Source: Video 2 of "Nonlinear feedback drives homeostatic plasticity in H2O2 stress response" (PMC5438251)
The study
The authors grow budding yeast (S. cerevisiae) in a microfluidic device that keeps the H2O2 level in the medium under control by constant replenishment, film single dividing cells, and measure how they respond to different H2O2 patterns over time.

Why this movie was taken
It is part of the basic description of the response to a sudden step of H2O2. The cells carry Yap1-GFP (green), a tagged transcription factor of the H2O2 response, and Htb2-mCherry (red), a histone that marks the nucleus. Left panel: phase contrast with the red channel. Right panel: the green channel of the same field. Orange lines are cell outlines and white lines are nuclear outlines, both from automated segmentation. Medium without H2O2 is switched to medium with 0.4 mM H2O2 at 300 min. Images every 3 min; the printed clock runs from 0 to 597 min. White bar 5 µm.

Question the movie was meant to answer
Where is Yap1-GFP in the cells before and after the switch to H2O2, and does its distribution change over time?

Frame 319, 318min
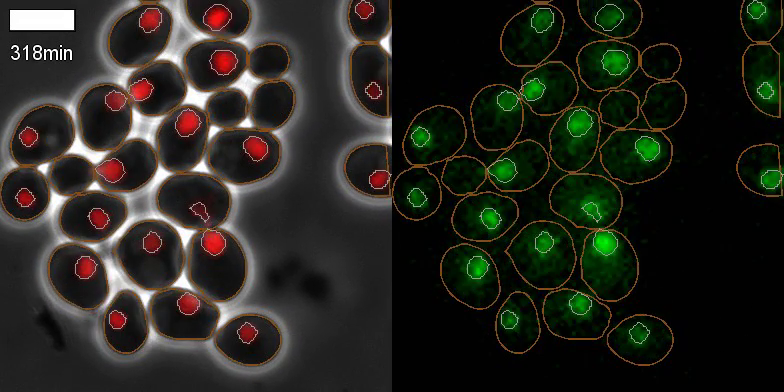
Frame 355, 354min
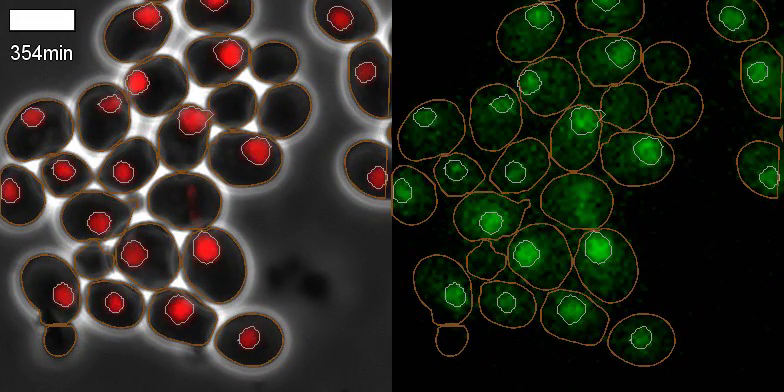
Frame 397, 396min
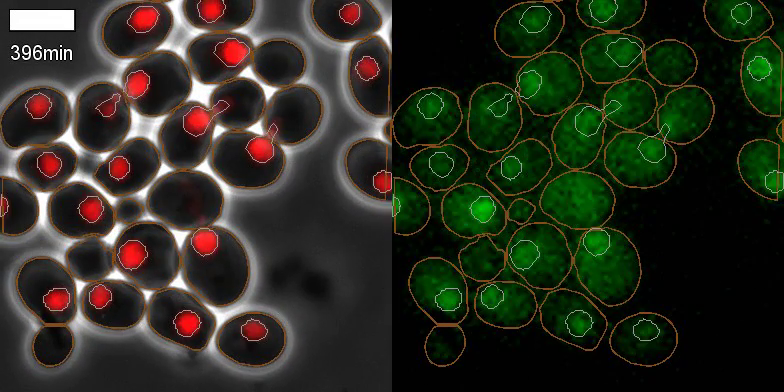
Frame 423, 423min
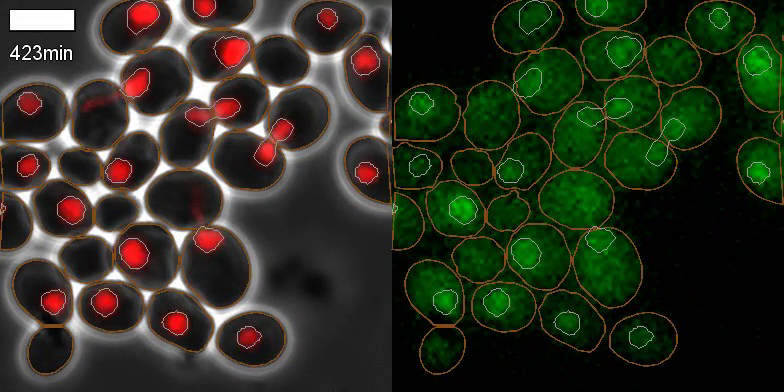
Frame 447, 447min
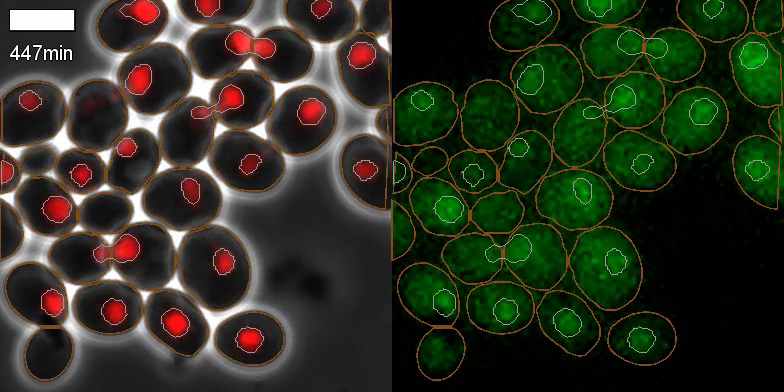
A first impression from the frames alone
Undivided nuclei that cross the neck end up mainly in the bud, so the transit looks directional and not a symmetric shuttle. Seen: in several pairs most Htb2-mCherry moves from the older cell into the bud and stays there for tens of minutes, leaving a faint remnant in the mother. The right-central nucleus sits in its bud for over two hours, the upper-left one is mostly in the partner after about 297 min, and the top and lower-central ones shift at about 450-465 min. The far-right pair (528-534 min) and the late right-central pair (570-597 min) do the same. Known: nuclei held before anaphase can shift both ways across the neck through cytoplasmic microtubule pulling. Inference: after peroxide, or under imaging stress, bud-directed pulling may win, perhaps because both spindle poles are captured by the bud cortex or mother-side anchoring is weak. Separation on release (right-central, top, far right) shows that the bud-resident state is reversible.

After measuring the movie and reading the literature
Stalled yeast nuclei slide into buds and stay
In one film of yeast given hydrogen peroxide, 7 of 9 stalled nuclei (one of them before the peroxide arrived) slid undivided into the bud and 0 of 7 slid back before dividing or before the film ended, whereas a known kind of stall makes nuclei shuttle to and fro.

A budding yeast normally parks its nucleus at the bud neck, then stretches it through and splits it within minutes. In this film several cells stall with a large bud. Do their undivided nuclei wander both ways, or go one way?

What could not be tested comes first: there is no unstressed control with this marker, no marker for spindle poles, dynein or nucleolus, and the cells form one related colony.

Cells were tracked from the outlines and histone signal summed in mother and bud at every unique 3-min image. Each receiving cell was seen to appear as a small empty bud. Of nine stalled pairs, seven nuclei crossed and two did not. After the bud first held the majority, 0 of 7 fell below 40% before division or film end: 762 pooled minutes above half, 3 not. Lower-central, right-central and top average 0.87-0.91 for about 1.4-2.4 h; upper-left averages 0.84 over five hours. The remaining three were followed for only 21-42 min, and right-upper is weak at 0.60. Nineteen ordinary divisions peak at a median of 0.60 and settle near half, so a slight bud-first bias is normal. A compact mass in the bud and a faint tail in the mother are plain in the montage.

Parts of the first report fail. Its far-right case is an ordinary division. Upper-left crossed at 291-297 min, before peroxide and at normal timing, and dipped to 0.49 before settling; right-central was already delayed. So peroxide is not required for entry. Release is seen in right-central, centre-upper and right-upper, probable at the top edge, absent in upper-left and lower-central.

The source paper explains a delay: peroxide-arrested cells mostly carry Ddc2 foci and raised Rnr3. Its Fig 1, made with these markers, uses the histone as a nuclear mask, and nothing I opened reports mother-bud position.

The geometry is known. DNA-damaged cells move nuclei into the daughter by a DYN1-dependent route. Cdc20-depleted cells, the nearest case, show the same bud mass and mother tail, but shift extensively both ways every 5-15 min. A mother-side brake on dynein is established. A checkpoint delay with unbalanced bud-directed pulling is the likeliest account, but cause and mechanism are inference.

What is left as new is the missing return, in seven nuclei, only four followed for long. An older key paper could not be read. I score it as a new case of a known kind, worth a controlled count of return rates.

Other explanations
1. Symmetric shuttle as in Cdc20 depletion. There extensive shifts occur every 5-15 min. At 3-min sampling, 762 bud-majority minutes should show many returns; 0 of 7 pairs fell below 0.4. Three pairs are too short to count for much, and upper-left wobbles. About 0.1.

2. Anaphase begun and frozen, or a FEAR/separase-type failure. For: upper-left crossed on time with a bilobed nucleus, and ordinary divisions overshoot into the bud (median peak 0.60, one at 0.85). Against: right-central sat compact in the bud for about two hours and then split. About 0.2 overall, higher for upper-left.

3. Swapped mother and bud. Excluded for the seven: the receiving cell emerges as an empty bud 48-129 min before crossing.

4. Focus or saturation artefact. Focus could dim one lobe, but neck constriction and complementary gain and loss are visible; saturation works against the finding. Under 0.05.

5. Imaging stress rather than peroxide as the cause of delay. Not excluded: right-central was delayed and upper-left had crossed before 300 min, and no control exists. It changes the cause, not the geometry.

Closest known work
Nearest: PMC5365125 (opened in passages), Cdc20-depleted S. cerevisiae with Htb2-mRFP. Same: undivided nucleus spans the neck, chromatin mass in bud with a narrow tail across the mother, nucleolus in mother; it also states that DNA damage can provoke transits. Differs: transits go both ways, extensive shifts every 5-15 min. What is left as new: 0 of 7 returns in H2O2-treated wild-type cells.

PMC4572706 (opened in passages): DNA-damaging KP1019. Same: histone-mCherry nuclei cross the neck into the daughter in about 65% of large-budded pre-anaphase cells, DYN1-dependent, both poles in one cell body in 82%. Differs: other agent, fixed time point, no residence time or return rate in the passages read.

PMC9375157 (opened in passages): mid-M arrests with bulk chromatin and rDNA in opposite bodies across the neck. Differs: no time-resolved direction after peroxide seen.

PMC5584168 (opened in passages): She1 inhibits dynein in the mother to send spindles toward the bud, a ready mechanism for bias. No nuclear retention after peroxide seen.

PMC1896138 (Dotiwala 2007; could not be opened): known only through PMC4572706. PMC12574999 (abstract only): old cells send chromosomes asymmetrically to daughters. From memory, unread: FEAR and esp1 mutants with nuclei in the daughter.

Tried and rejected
A binomial test of 7/7 entering the bud was dropped: every nucleus starts in the mother and the cells are related, so it does not test direction. Extra pairs (15>17, 19>20, 16>42) were dropped as already divided sisters or wrong parents. The automatic division list included edge cells and tracking breaks (buds 12, 41, 54, 59, 42) and weak or edge cases (7, 24, 35, 43, 49), dropped by eye, not blind. My per-cell saturation counter was invalid in the first tracking run; only the whole-image count is used. Five other movies gave no usable test. Eight literature searches found no H2O2 paper on directional nuclear retention, but they cover only titles and abstracts of open papers.

